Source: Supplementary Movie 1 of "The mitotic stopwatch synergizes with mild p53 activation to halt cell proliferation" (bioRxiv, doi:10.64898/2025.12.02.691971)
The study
The authors use CRISPR/Cas9 knockouts in human RPE1 cells to find essential genes whose loss affects proliferation differently with or without the mitotic stopwatch, a pathway that monitors time spent in mitosis. A secondary live-imaging screen measures mitotic timing after inducible knockout (iKO) in USP28Δ cells, which lack the stopwatch.

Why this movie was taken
It illustrates the automated staging method. Rows: no gRNA control (top), MAD2L1BP iKO (middle; encodes p31comet), PLK4 iKO (bottom; encodes a kinase). Three example cells per row, filmed 3 days after knockout induction. Grey signal is SiR-DNA (chromatin). The square at lower left of each panel is the stage assigned by CellCognition software from chromatin morphology; the colour key is at right. Spinning-disk confocal, maximum projections of 5 sections 2.5 µm apart, every 5 min. The printed clock gives minutes relative to prometaphase onset, from -5 to 80. Scale bar 10 µm.

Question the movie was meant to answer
How do cells in each row progress through the mitotic stages, and how long does each stage last?

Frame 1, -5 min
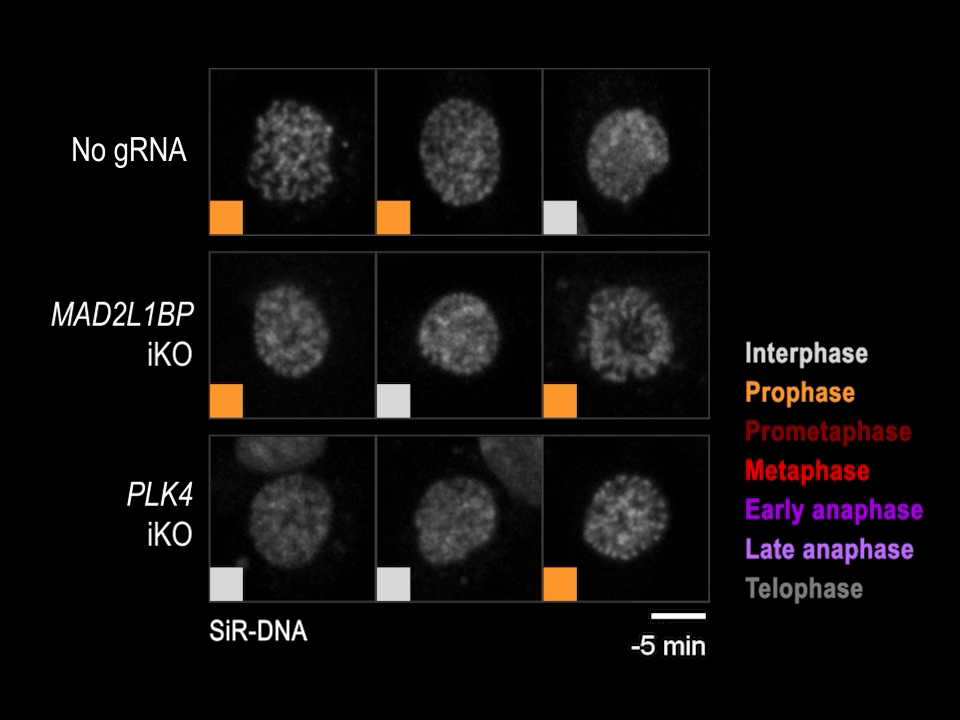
These human RPE1 cells are on the threshold of mitosis, condensing their duplicated chromosomes before the nuclear envelope opens and spindle microtubules can capture kinetochores. Normally, unattached kinetochores convert MAD2 to its closed form, which helps build the mitotic checkpoint complex that restrains APC/C. Once every chromosome is attached, that complex is dismantled, and APC/C triggers securin and cyclin B destruction and anaphase. The knockouts strike different parts of this timing system: p31comet works with TRIP13 to disassemble the checkpoint complex and recycle MAD2, whereas PLK4 drives centriole duplication, so its loss should progressively deplete centrosomes and hamper spindle assembly. The screen uses USP28Δ cells, in which a long mitosis cannot trigger the stopwatch's p53 arrest in the daughters, so cells can keep cycling despite delays.

Five cells are already in prophase by the classifier, their SiR-DNA signal resolved into coarse granules or threads. The first control cell and the third MAD2L1BP cell are furthest on: their threads are well separated and their outlines already ragged, so their envelopes may be starting to open under a prophase label. In the latter, threads surround a chromatin-poor centre, perhaps a nucleolar region or a gap around the forming spindle. Four cells are still called interphase, with finer chromatin in smooth-edged nuclei. This mix occurs within rows, including the control, so it probably reflects 5-min sampling and a classification threshold on gradual condensation; no knockout effect on timing is evident yet. A small, faint chromatin body lies just outside the first PLK4 nucleus, perhaps a micronucleus left by an earlier faulty division.

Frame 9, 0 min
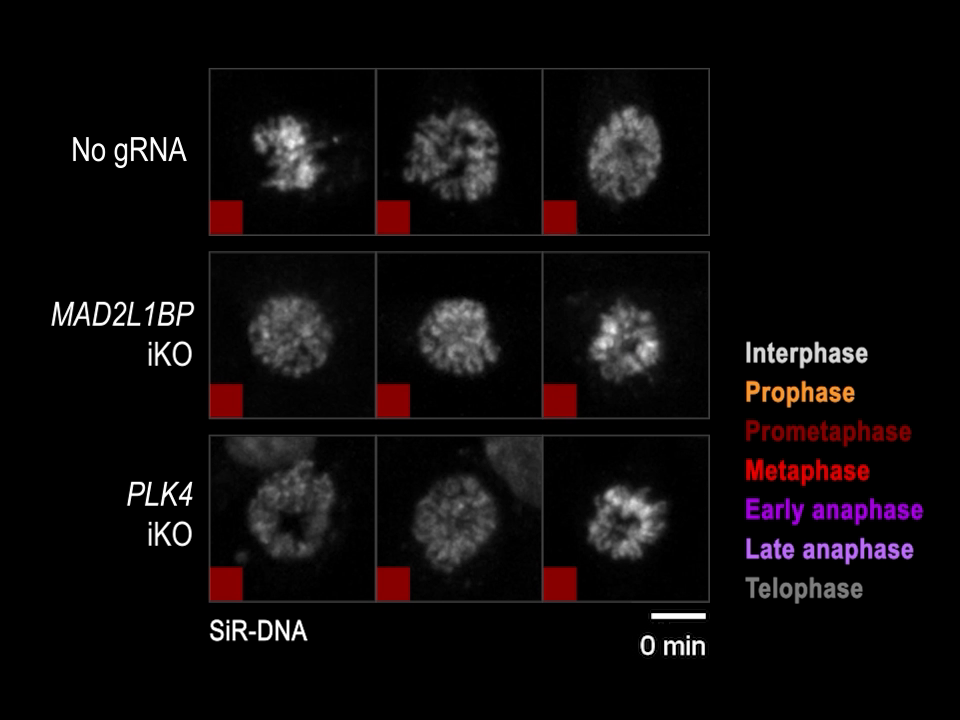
All nine cells have now passed into prometaphase, when the nuclear envelope has probably just broken down and microtubules can reach the kinetochores. The smooth nuclear outlines have given way in most cells to ragged edges formed by individual chromosome arms. The shared timing is set by alignment to this transition. The four cells called interphase 5 min ago show no prophase label in between, supporting limited sampling and a gradual threshold.

The first control cell is furthest along: its chromosomes have already gathered into an irregular band with protruding arms, so capture and congression probably began soon after the last frame. The third cells of both knockout rows have drawn their chromosomes into compact rings. In other human cells, such rings form around the nascent spindle; in the PLK4 cell, a monopolar rosette is also possible. The other cells remain more dispersed. Unattached kinetochores should now be generating checkpoint complex, but no row differs consistently yet; p31comet's role in ending that signal would matter later.

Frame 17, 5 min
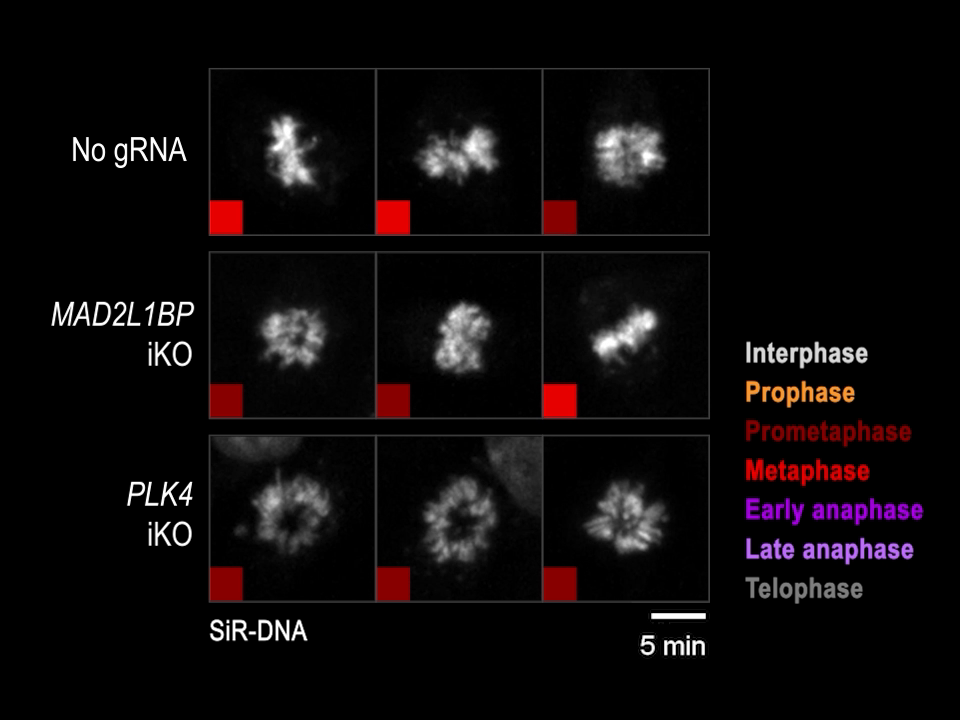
Spindles in the control and MAD2L1BP cells are now pulling scattered chromosomes toward a common equator, while the PLK4 cells lag. Two control cells and the third MAD2L1BP cell are called metaphase. That MAD2L1BP cell turned its ring into a narrow band within 5 min, so its ring was probably a normal step toward bipolar alignment. This fits p31comet acting on checkpoint silencing rather than on congression. The second control cell's band is still lobed, with protruding arms, so the label probably precedes full attachment, and its checkpoint may still be active.

All three PLK4 cells remain in prometaphase, with chromosomes around a centre and arms pointing outward, most clearly in the third. In other cells, microtubules and chromokinesins push arms away from a pole, so a monopolar or poorly separated spindle is plausible after centriole loss. A ring seen end-on would look similar, and the first MAD2L1BP cell also has one, so persistence will be the test.

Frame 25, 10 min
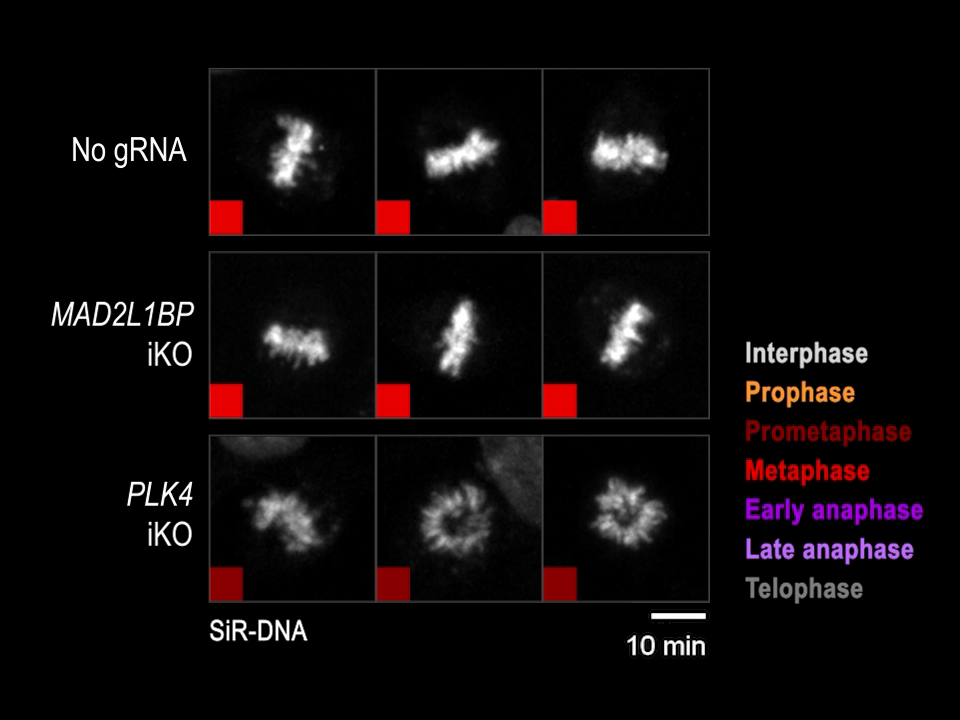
The control and MAD2L1BP cells have now built working bipolar spindles, with all six chromosome sets aligned at an equator and called metaphase. The first MAD2L1BP cell's ring flattened into a plate within 5 min, so that ring was a normal congression step, and p31comet loss has not visibly slowed alignment. Its expected effect, slower dismantling of the checkpoint complex, would instead appear as extended metaphase. Arms still protrude from several plates, so the last attachments may not be complete.

All three PLK4 cells remain in prometaphase. The second and third keep their chromosomes around an open centre, which strengthens the case for a monopolar or poorly separated spindle, although an end-on ring is still possible. The first has changed from a ring to a broad, bent arc, perhaps because its poles are starting to separate or the array has tilted. In other centriole-depleted cells, bipolarity is reached slowly through motors and microtubule self-organization; meanwhile, unattached kinetochores probably keep APC/C restrained here.

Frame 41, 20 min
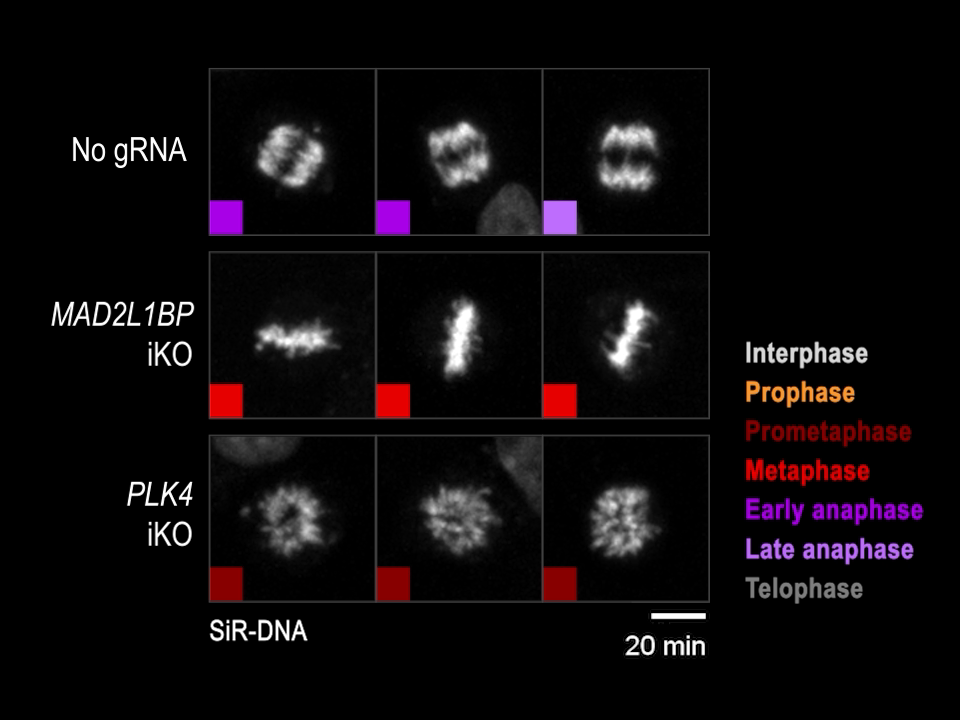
The control cells have satisfied the checkpoint and entered anaphase: still aligned at 15 min, all three have split their sister chromatids within the next 5 min. APC/C has presumably driven securin destruction, freeing separase to cut cohesin. The third is called late anaphase, with its chromatid sets furthest apart, so it probably started slightly earlier.

The MAD2L1BP cells remain in metaphase. The first plate has narrowed since 10 min, the second loosened at 15 min and drew in again, and the third still has arms projecting, yet all three are now at least as thin as the control plates were just before they split. This first divergence from control therefore looks unlike poor alignment and fits slow checkpoint-complex disassembly without p31comet, although one late kinetochore would go unseen and the delay is still short. In other cells, a truncated p31comet that cannot support disassembly likewise prolongs metaphase (PMC10721328).

The PLK4 cells remain in prometaphase. The first cell's arc has reverted to a rosette, while the second passed from ring to arc and back to a rounded cluster. This argues against the first cell's poles having started to separate: a tilting, cup-shaped array around one pole better explains both views, though spindle poles are unlabelled.

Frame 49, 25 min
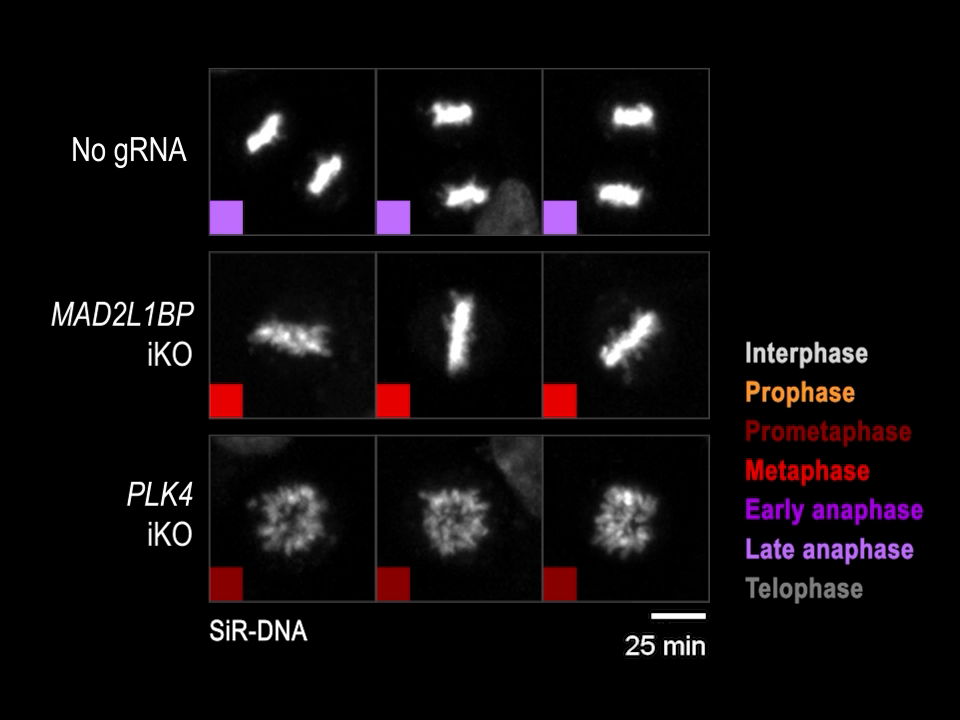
The control cells are driving their separated sister chromatids to opposite ends of the cell, and the first two have now joined the third in late anaphase. The gap between sets has roughly doubled, to about 14-16 µm, in 5 min. Kinetochore-fibre shortening and spindle elongation probably both contribute, though unlabelled microtubules leave their shares unknown. Each set has packed into a short, dense bar, probably as its chromatids are drawn together near a pole; tighter chromatin itself need not be involved, since electron microscopy of RPE1 cells found chromosome volume constant into early anaphase and rising in late anaphase (PMC11346515). No lagging chromosomes or bridges are evident.

The MAD2L1BP cells still hold intact metaphase plates, so their sister cohesion persists while control sisters are far apart. The second cell's compact plate makes delayed checkpoint silencing more plausible than failed congression, although one late kinetochore could go unnoticed. The third plate has rotated, perhaps through cortical dynein pulling, and still has a protruding arm.

The PLK4 cells remain rounded chromosome clusters without a plate. Three similar clusters make a chance end-on view less likely and favour poorly separated poles.

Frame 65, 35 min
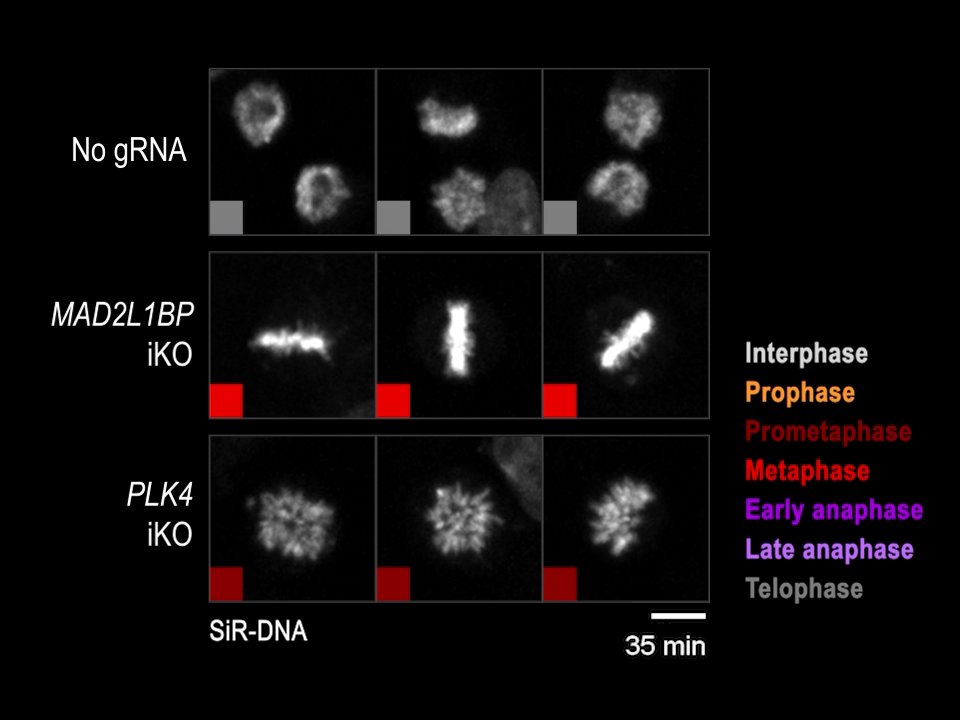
The control cells are now leaving mitosis, rebuilding two daughter nuclei about 15 min after anaphase onset. Their dense chromatid bars bent and loosened by 30 min, and by 35 min all three pairs are broader, dimmer discs or rings classified as telophase. With CDK1 activity presumably falling, phosphatases can reverse mitotic phosphorylation, allowing decondensation and nuclear envelope reassembly, though neither envelope nor cytokinesis is labelled. The ring-shaped sets probably mark where spindle microtubules met the chromatin, now seen more nearly face-on as the daughters tilt.

The MAD2L1BP cells stay in metaphase, now 25-30 min after alignment, against 10-15 min in control. The first plate has narrowed since 25 min. The third has lost its longest protruding arm but keeps short ones on both faces; control plates were looser than this just before they divided, so such arms need not mean a missing attachment. Slow checkpoint silencing still explains the hold better than delayed congression.

The PLK4 cells remain in prometaphase. The first two alternate between open rings and filled rosettes; the third has become irregular and elongated, from tilting or early pole separation.

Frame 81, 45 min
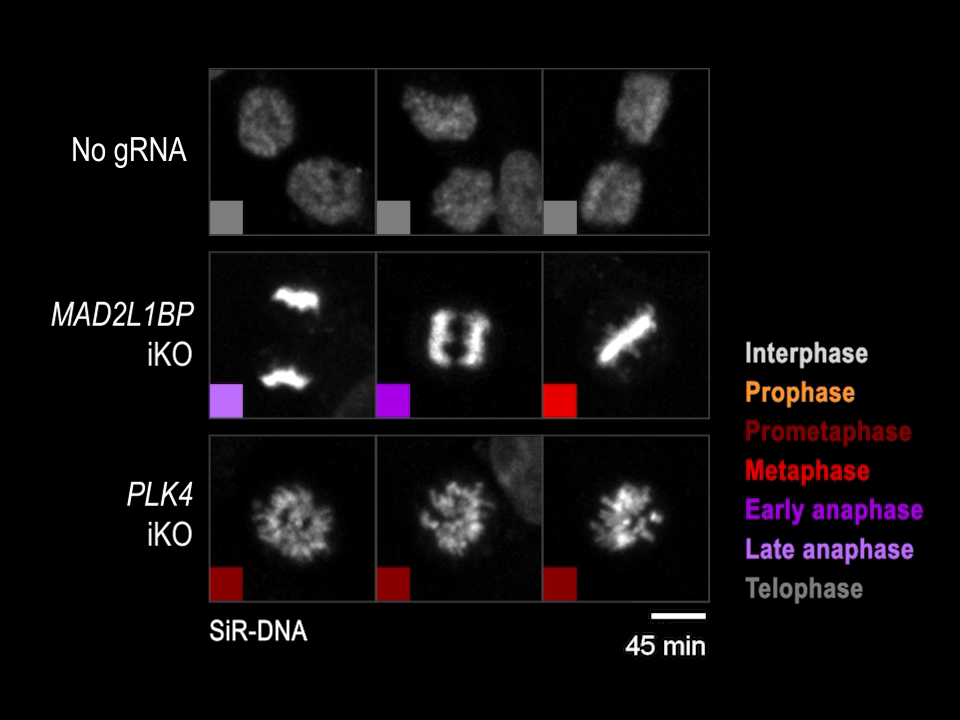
Two MAD2L1BP cells have now escaped the checkpoint and split their sisters, so p31comet loss delays anaphase rather than blocking it. The first held metaphase for about 30 min and the second about 35 min, against 10-15 min in control. Residual disassembly probably releases APC/C eventually, perhaps through APC15-dependent turnover of CDC20, which acts in parallel with TRIP13 in other human cells (PMC6195577). Once released, the first cell's chromatid sets moved from roughly 7 to 16 µm apart within 5 min, much like control, and no bridge remains, so the separation machinery seems intact. The third cell is still in metaphase after 40 min; short arms flank its plate as before and the plate is no looser, so nothing suggests failing alignment, although a single late attachment remains possible there.

The control daughters keep expanding and decondensing into smoother, dimmer nuclei, consistent with import through reassembled envelopes, although the classifier still calls them telophase.

The PLK4 cells remain in prometaphase at 45 min without a plate, still rearranging between rosettes, open arcs and irregular clusters. The third did not elongate further, so its earlier shape was probably tilting rather than pole separation.

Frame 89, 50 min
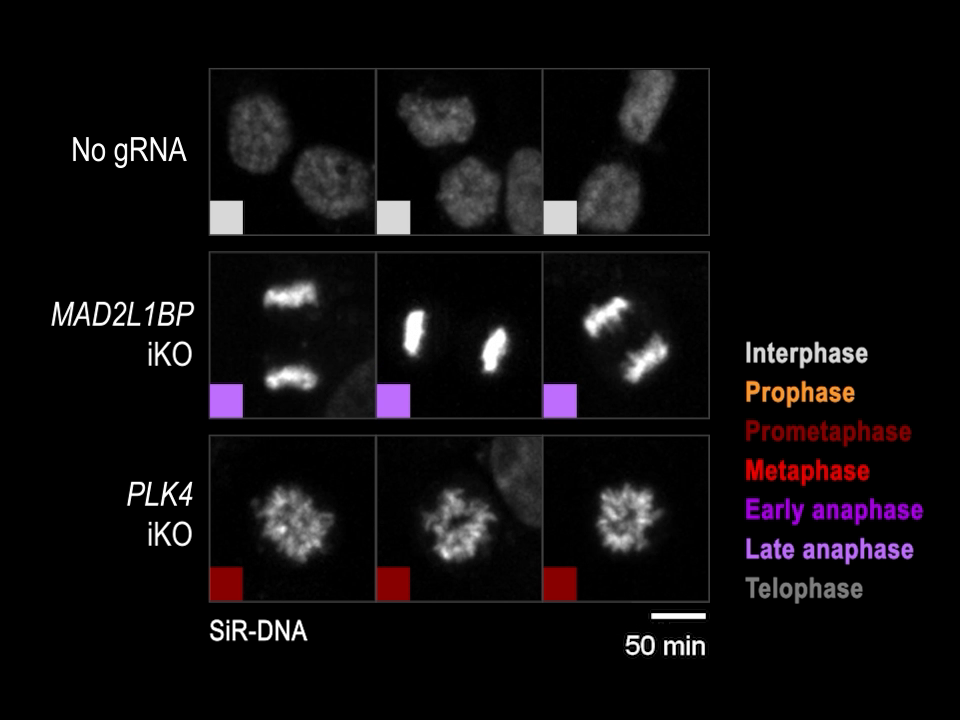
All three MAD2L1BP cells have now overcome the checkpoint, the third entering anaphase since the last frame after about 40-45 min in metaphase, against 10-15 min in control. Its sisters are already about 12 µm apart, with arms trailing but no bridge or lagging chromosome, so any late attachment was evidently resolved; it may still have added to the delay expected from slow checkpoint-complex disassembly. The second cell's sets moved from about 7 to 16 µm apart and compacted into dense bars, a control-like pace. The first cell's separation has plateaued near 16 µm, so its main chromosome movement is probably over.

The control daughters have dimmer, smoother nuclei and are now called interphase, about 30 min after anaphase onset, consistent with continued decondensation and nuclear expansion.

The PLK4 cells remain in prometaphase. The third cell's irregular cluster has rounded back into a rosette, again favouring a tilting array around unseparated poles over progress toward bipolarity.

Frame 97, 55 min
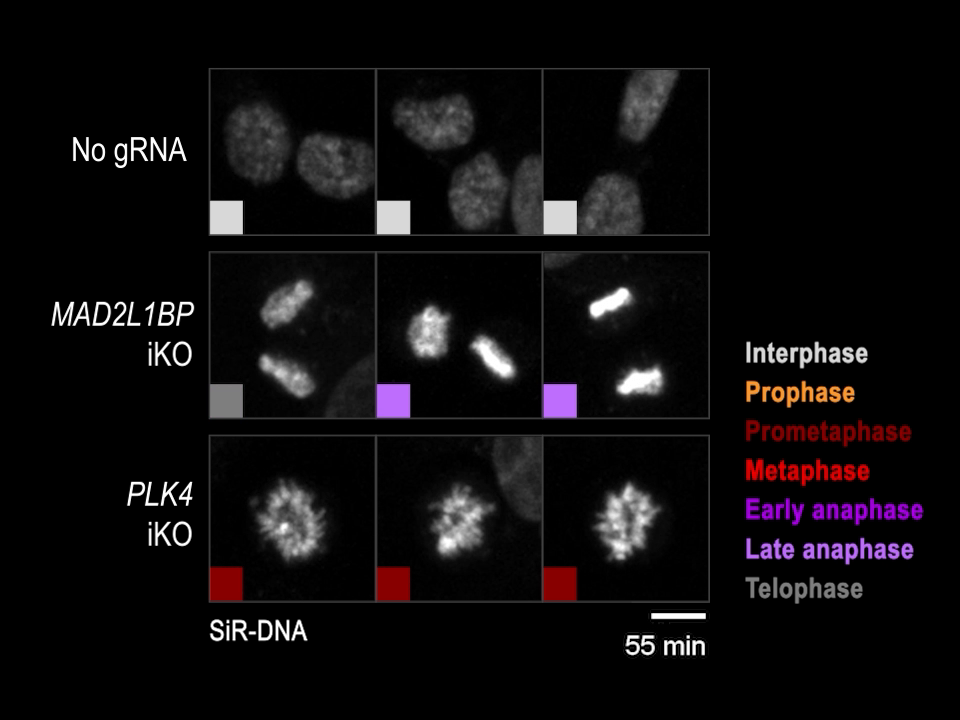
The MAD2L1BP cells are now leaving mitosis at a control-like pace, so p31comet loss has delayed the anaphase trigger without visibly slowing the later steps. The first cell's chromatid bars have broadened and dimmed into telophase about 15 min after anaphase onset, the same interval as in control. The second cell, about 10 min after onset, has one broad, looser set and one still bar-like, probably because its daughters have tilted differently as decondensation begins. In both cells the sets lie 2-3 µm closer than before, probably through daughter rotation and spindle relaxation rather than reversed segregation. The third cell's sisters have moved from about 12 to 16 µm apart and packed into dense bars, with the trailing arms drawn in.

The PLK4 cells remain in prometaphase at 55 min. The second's open ring has closed into an irregular cluster, and the third has lengthened around a slit-like centre; earlier elongation reversed, so this alone does not establish pole separation.

The control daughters remain in interphase, with little further chromatin change.

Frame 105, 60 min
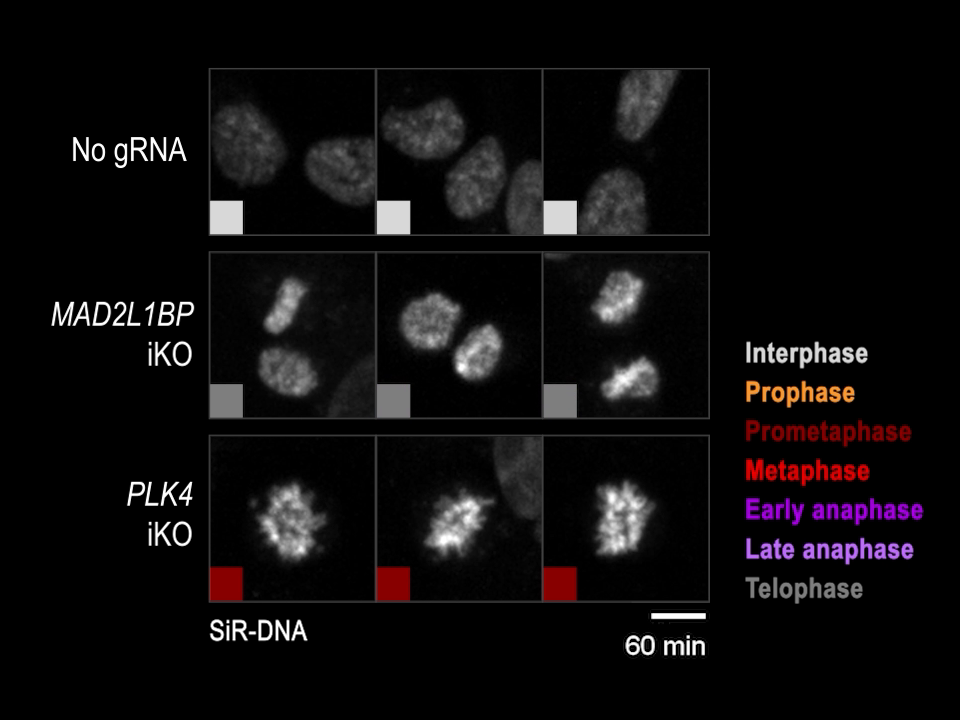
All three MAD2L1BP cells have now reached telophase, relaxing anaphase-compacted chromatin and presumably rebuilding envelopes around it. In the third cell, the dense bars seen 5 min ago have become broader, dimmer and granular, 10-15 min after anaphase onset; the second cell reached this point about 15 min after onset. Both intervals resemble control, so even the longest metaphase hold has left mitotic exit looking normal, consistent with p31comet acting mainly before APC/C activation. The second cell's daughters are rounder and a further 2-3 µm closer, probably because they are repositioning after segregation. One daughter of the first cell looks narrow while its sister is a broad disc, which suggests tilting rather than recondensation.

The PLK4 cells remain in prometaphase at 60 min. The second has gathered into a broad, oblique band and the third into a wide block, arms projecting on both sides. Early bipolar organization is possible, but neither is yet a narrow plate and similar shapes have reverted before.

The control daughters remain in interphase, and the first pair has moved apart, probably as the cells respread.

